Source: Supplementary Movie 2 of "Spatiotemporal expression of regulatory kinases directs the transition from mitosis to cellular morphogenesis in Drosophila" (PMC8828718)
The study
The authors use Drosophila embryos to ask how immature, post-mitotic muscle cells (myotubes) elongate and attach to tendon cells in the ectoderm, and test what the serine/threonine kinase Back seat driver (Bsd) does in this. The bsd1 allele, from a mutagenesis screen, is an embryonic lethal nonsense mutation (Q545*) predicted to truncate the protein.

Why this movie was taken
Myotubes attach to tendon cells, so the tendon cells themselves had to be examined in the mutant. Live embryos are filmed from Stage 12, wild type (wt) on the left and bsd1 on the right. Tendon cells are marked with the sr driver (sr>eGFP in the legend) and shown in magenta; the legend does not explain this colour, and whether the signal is eGFP or a separate nuclear reporter is unsure. The methods give one scan every 6 min; the printed clock runs from 0:00 to 4:42, read as hours:minutes. A scale bar is drawn, but its length is not stated; orientation is not stated.

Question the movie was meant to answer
How do the number and position of labelled tendon cells over time compare between wild-type and bsd1 embryos?

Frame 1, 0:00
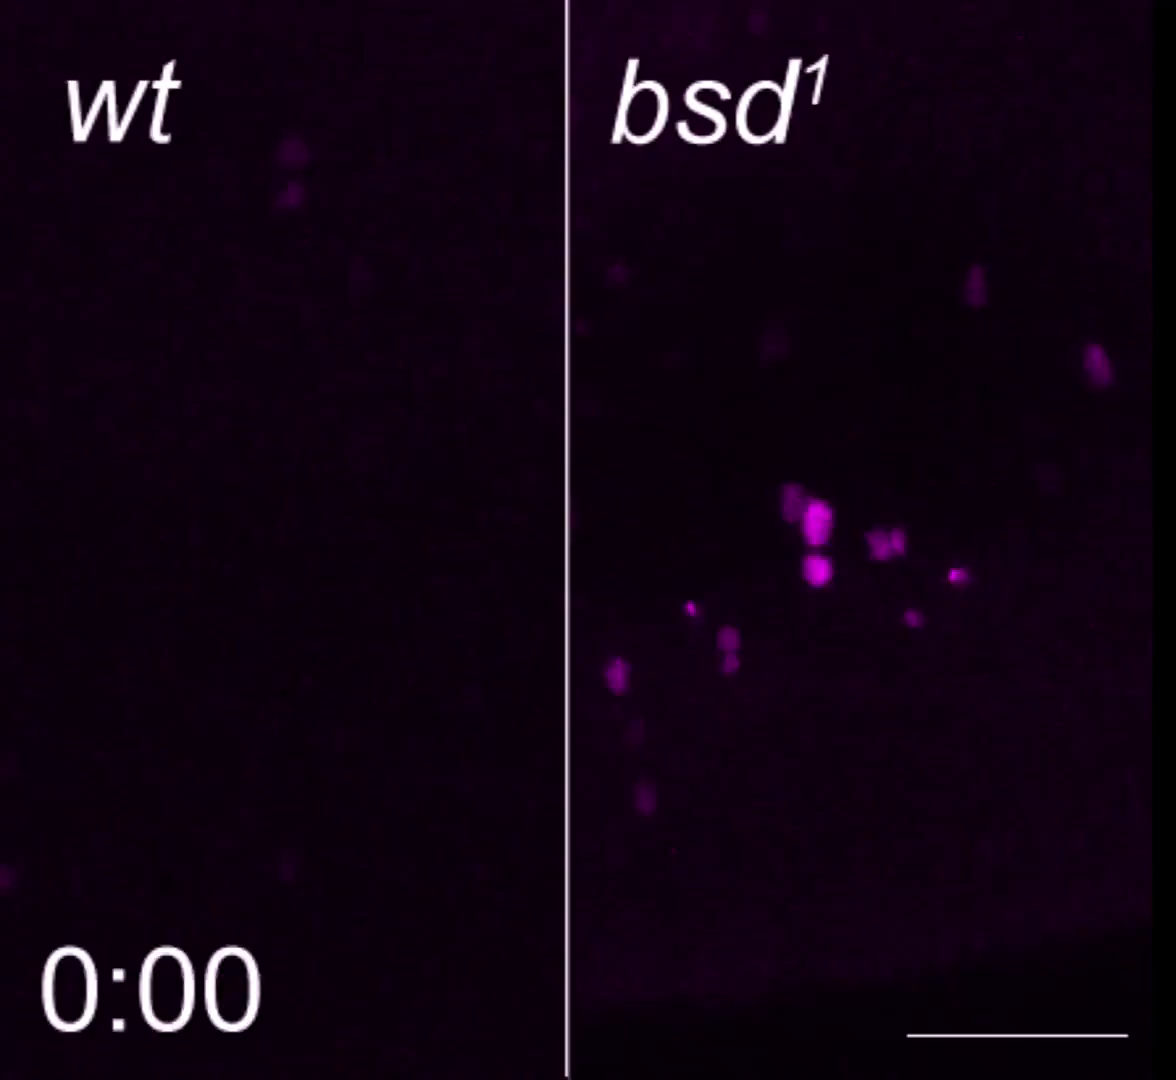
Tendon cells are ectodermal cells that become the anchor points for the embryo's body-wall muscles. From other work, segmental patterning signals switch on the transcription factor Stripe (Sr) in their precursors before muscles arrive. Myotubes then extend toward these cells and attach through integrin junctions, and EGFR signalling triggered by the arriving muscle helps maintain tendon fate. If bsd1 disturbs muscle attachment, either the myotubes or their targets could be at fault, so this movie follows the targets alone; the myotubes are unlabelled.

At Stage 12 the sr-driven reporter is only beginning to accumulate. In wild type, one faint pair of cells and a few barely detectable spots stand out. The bsd1 embryo already has roughly a dozen labelled spots of very unequal brightness, including a strong adjacent pair, so its cells have probably started expressing at different times. The compact ovals could be nuclei or small rounded cells, and the tiniest bright dots might be fragments rather than whole tendon cells.

Neither embryo yet shows a clear segmental array. The mutant therefore can make sr-positive cells, but its apparent lead is not evidence of extra or premature tendon cells: small differences in staging, mounting or reporter level could produce it.

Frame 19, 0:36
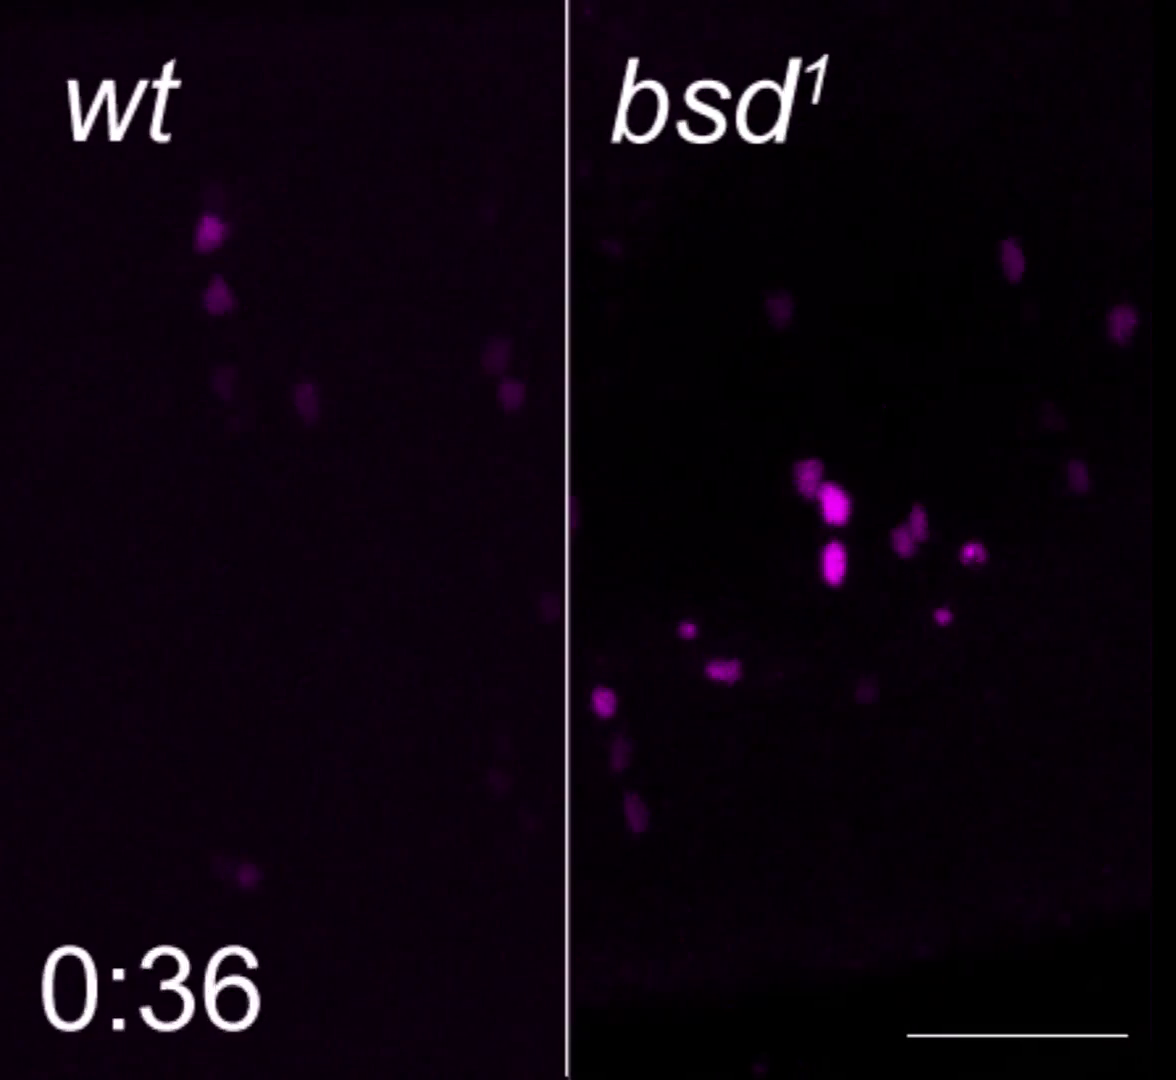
More ectodermal cells are reaching detectable sr-driven expression in both embryos. In wild type, the first pair brightens steadily, fainter cells appear below and beside it, and another pair emerges some distance away, perhaps at the equivalent position in the next segment. Gradual brightening without visible division suggests reporter building up in cells already specified, with signal lagging behind sr activation.

The bsd1 embryo mainly keeps and strengthens its starting set, adding only a few faint cells, so the mutant's early lead is narrowing. This favours a difference in staging or reporter timing over extra tendon cells, although changing background in the mutant makes brightness comparisons unreliable.

The wild-type pair shifts together while its members move apart, and the bright mutant pair also ends farther apart. Probably the surrounding epithelium is carrying and stretching them, with germ-band retraction one possible cause at this stage. The mutant's tiny dots persist, so they are not fleeting debris, but their identity remains open.

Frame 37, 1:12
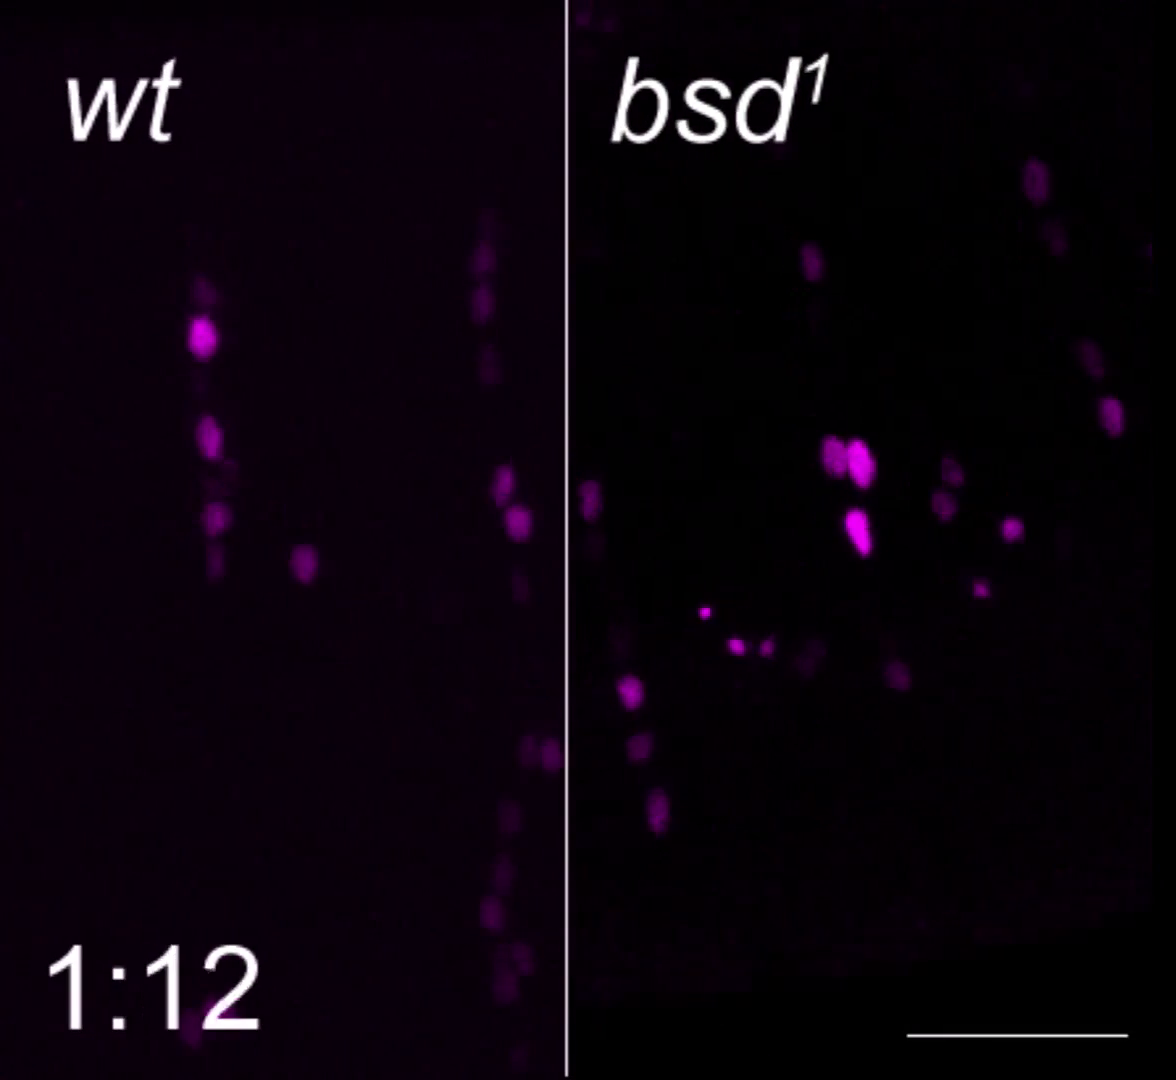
Wild-type ectoderm is now resolving into segmentally repeated files of tendon cells. More cells join the original pair in one file, and a second file emerges about one segment away, mostly by gradual brightening in place, so sr-driven reporter is probably catching up in cells already patterned by segmental signals. The original pair keeps separating as the tissue carries it along, consistent with continued epithelial stretching.

The bsd1 cells also fall into roughly three oblique, similarly spaced files, though these are sparser and still unequal in brightness. Segmental placement therefore does not obviously require full-length Bsd; the wild type's faster gain could still reflect staging or the plane imaged. Against the general rise, two full-sized bsd1 cells next to the bright adjacent pair lose roughly a third to a half of their signal, so they may be switching sr off or sinking out of focus.

Between the mutant files, a body that was already double-lobed at 0:00 and had since turned about a quarter turn comes apart into two small bright dots around 1:00. Its parts stay smaller than neighbouring cells, favouring a dying, fragmenting cell over division, although there is no death marker. In normal embryos the few epidermal deaths cluster in the middle of segments, away from EGFR ligand sources (PMC6231689), so such bodies need not be a mutant effect. They should not be counted as tendon cells.

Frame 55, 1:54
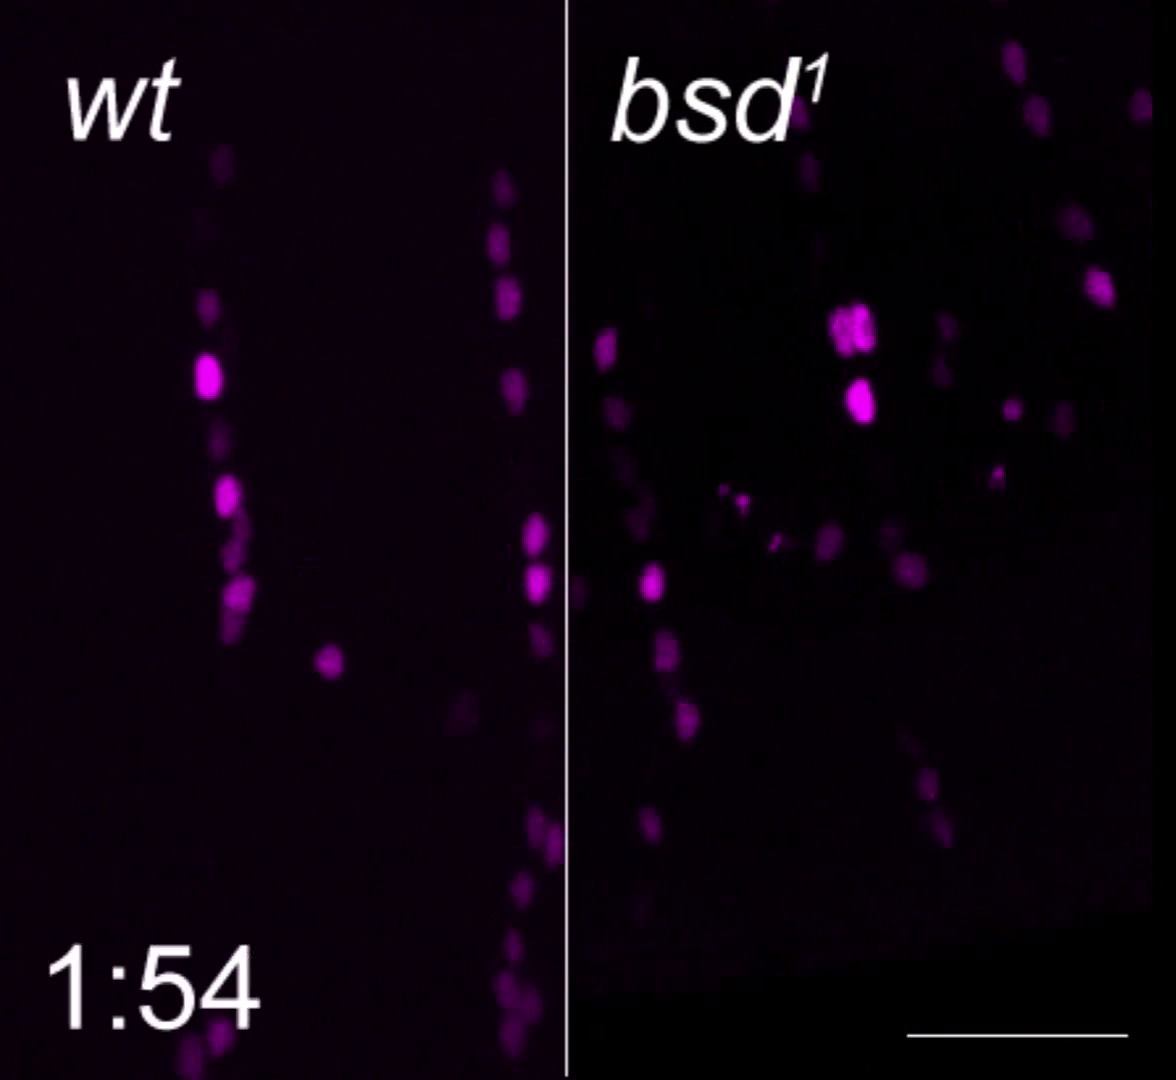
Tendon-cell files are filling in and lengthening in both embryos, so the mutant ectoderm keeps adding sr-positive cells at segmentally appropriate places. In bsd1, faint cells appear in the gaps of one file, then further cells emerge beyond its end and along the line of the neighbouring file. The dimmer member of the bright adjacent pair nearly catches up with its partner. Because cells brighten gradually where they lie, delayed reporter build-up in already patterned cells remains the best explanation, though cells entering the imaged plane could contribute.

Not every cell gains. The two full-sized bsd1 cells next to that pair fall to about half of their 1:12 signal or less while their neighbours brighten. Other work finds that sr expression lasts only in tendon cells that gain a muscle (PMC10151533), so this could be transient expression, but with muscles unlabelled, sinking out of focus is as likely.

Spacing within files widens in both genotypes, which suggests continued stretching of the epithelium rather than independent tendon-cell migration. The files drift in opposite directions, probably through differences in mounting or embryo rolling.

The mutant's tiny bodies shrink, dim and break into smaller pieces while neighbouring full-sized cells brighten. This strengthens the case for dying-cell debris over mitosis, but one embryo cannot show that bsd1 causes the death.

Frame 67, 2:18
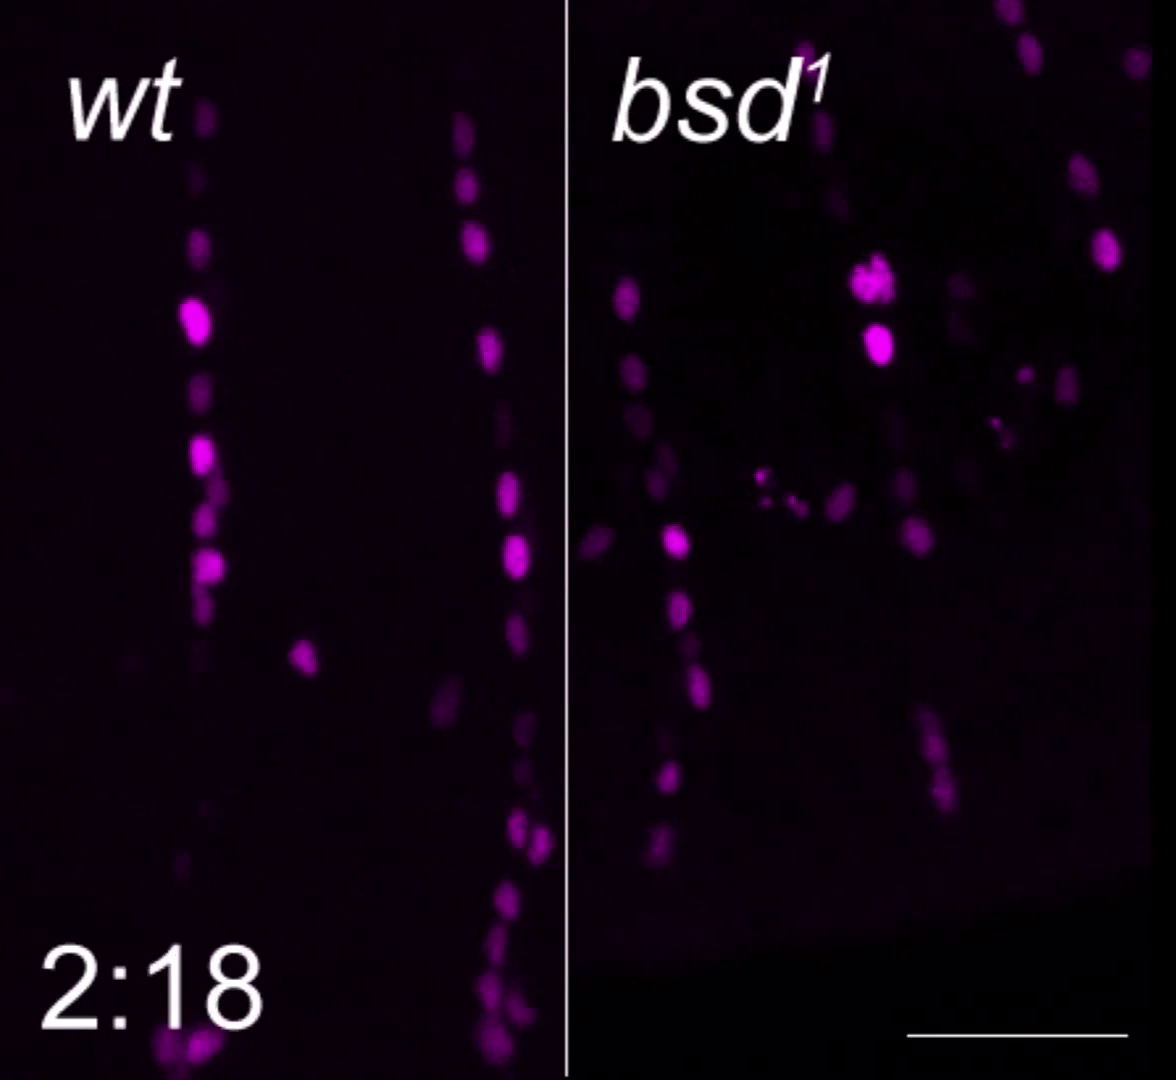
The ectoderm in both embryos is completing its segmental tendon pattern mainly by filling gaps. In bsd1, faint cells strengthen at the lower ends of two files and a new one appears between established neighbours; in wild type, weak cells begin to bridge the long gap in one file. These arise in place without visible division, so late reporter build-up remains the best explanation.

A second element of the pattern is now clearer: three bsd1 cells, one beside each file, sit at equivalent offsets, and a brightening wild-type cell occupies a similar place. They are probably segmentally repeated tendon cells within the segment rather than strays, so bsd1 seems to retain this subset too, although one entered view partly through tissue drift.

The mutant's tiny bodies fragment further, and one group draws closer together while nearby cells keep their order. That independent movement favours debris, perhaps gathered by a phagocyte, but no phagocyte is labelled.

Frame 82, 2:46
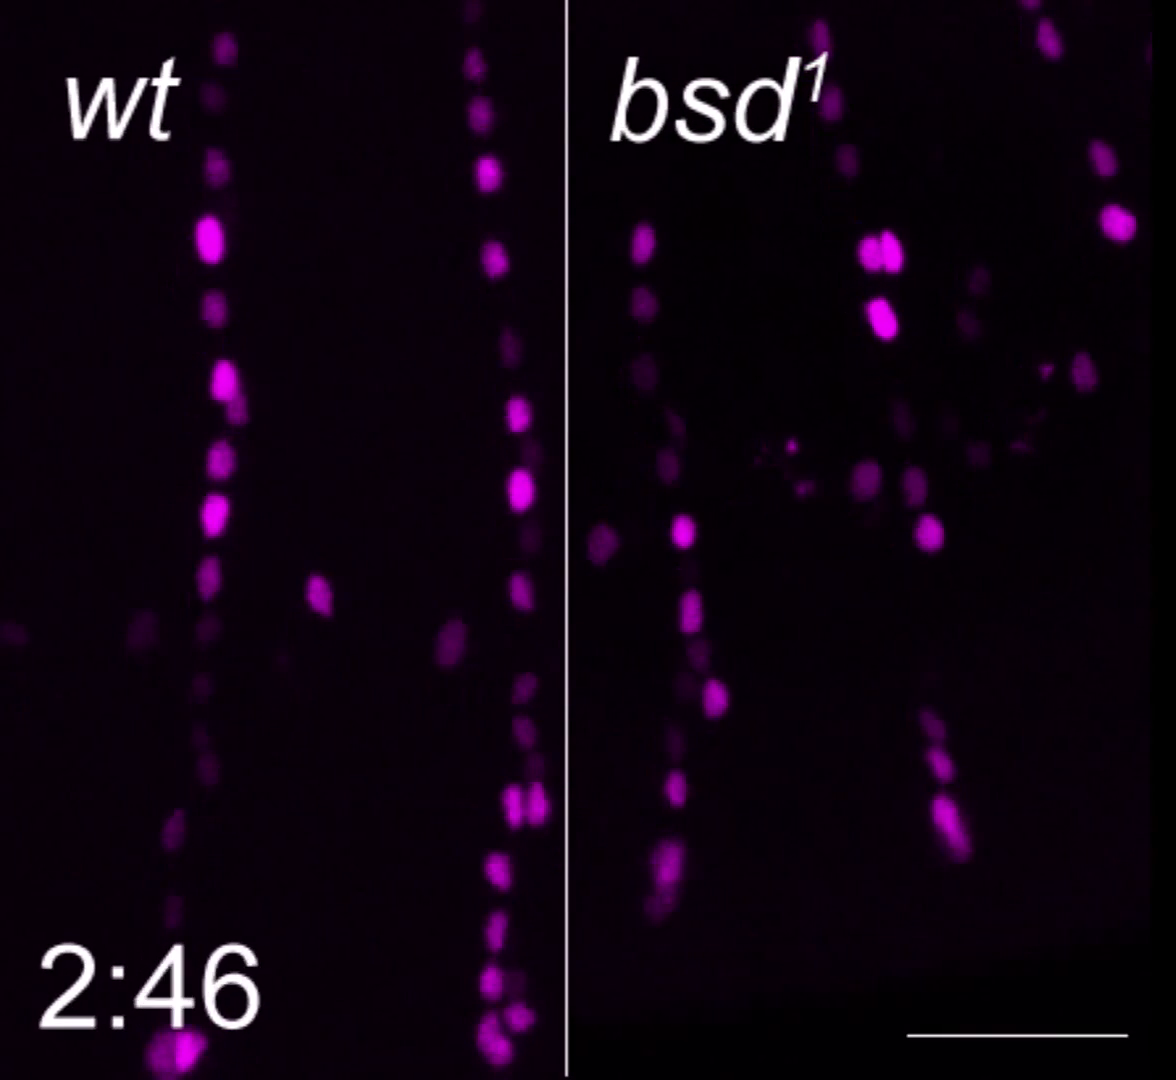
Wild-type tendon cells now almost close the last long gap in one file: a chain of weakly labelled cells strengthens in place, showing that this stretch contained late-reporting tendon cells. The bsd1 files also gain signal at their lower ends, but one keeps an unlabelled gap. In both embryos each file lengthens as its two ends are carried apart, so the epithelium is still stretching.

The scattered wild-type cells now show a repeat. Two faint newcomers match two established cells about one segment away, suggesting two tendon positions between successive files. All three bsd1 cells correspond best to the position just beside a file. The second is uncertain: the fading, fragmenting bodies lie near it, so its cells might have died there, but embryo tilt makes that only a guess.

The bright adjacent pair in the middle bsd1 file, whose outlines had run together into one lobed mass at 2:18, again shows as two side-by-side ovals of similar brightness. These are the same two cells that have lain together since 0:00, so changing overlap or focus explains the parting; no division or added tendon cell is needed.

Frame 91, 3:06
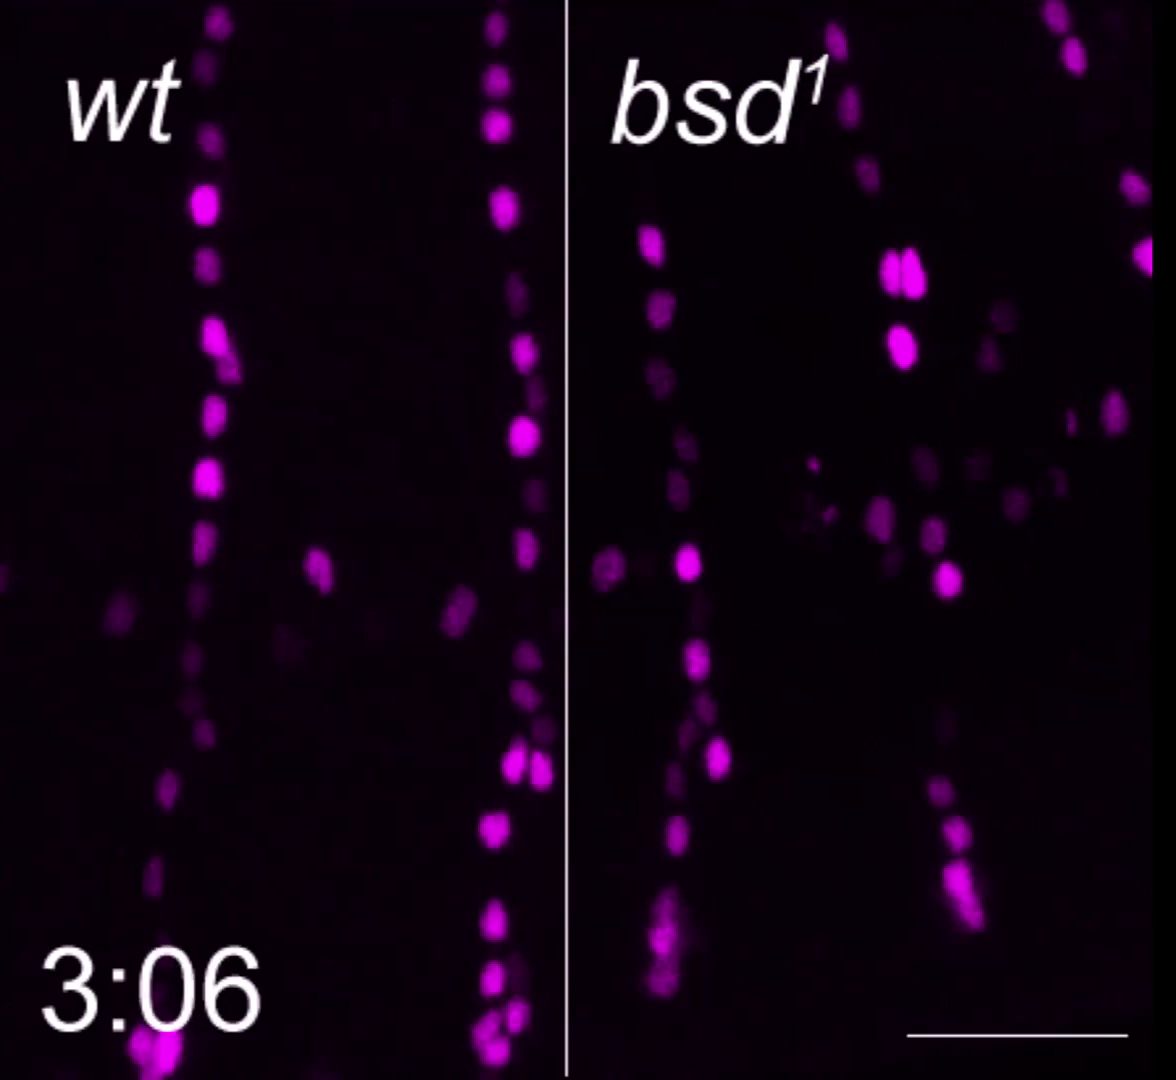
Tendon-cell files are now lengthening faster than they gain cells, so stretching epithelium dominates this interval. In bsd1, the upper end of one file barely moves while its lower end travels downward, lengthening the file by about a tenth; its crowded lower tip opens into about three overlapping bodies. In wild type, two neighbouring lower cells separate markedly after 2:54. Cell order is retained in both embryos, as expected if tissue carries the cells, perhaps during dorsal closure.

Reporter still builds slowly in place: established bsd1 cells strengthen, and one faint cell emerges beneath a beside-file cell. In the neighbouring file, a single very faint cell begins to show near the lower edge of the long gap, so that stretch is not wholly without sr-positive cells.

A weak bsd1 cell between two files is now clearer, at about the same relative position as the second wild-type intersegmental cell. This weakens my guess that cells at that position died, although no match appears between the other files. The tiny bodies nearby persist but remain faint.

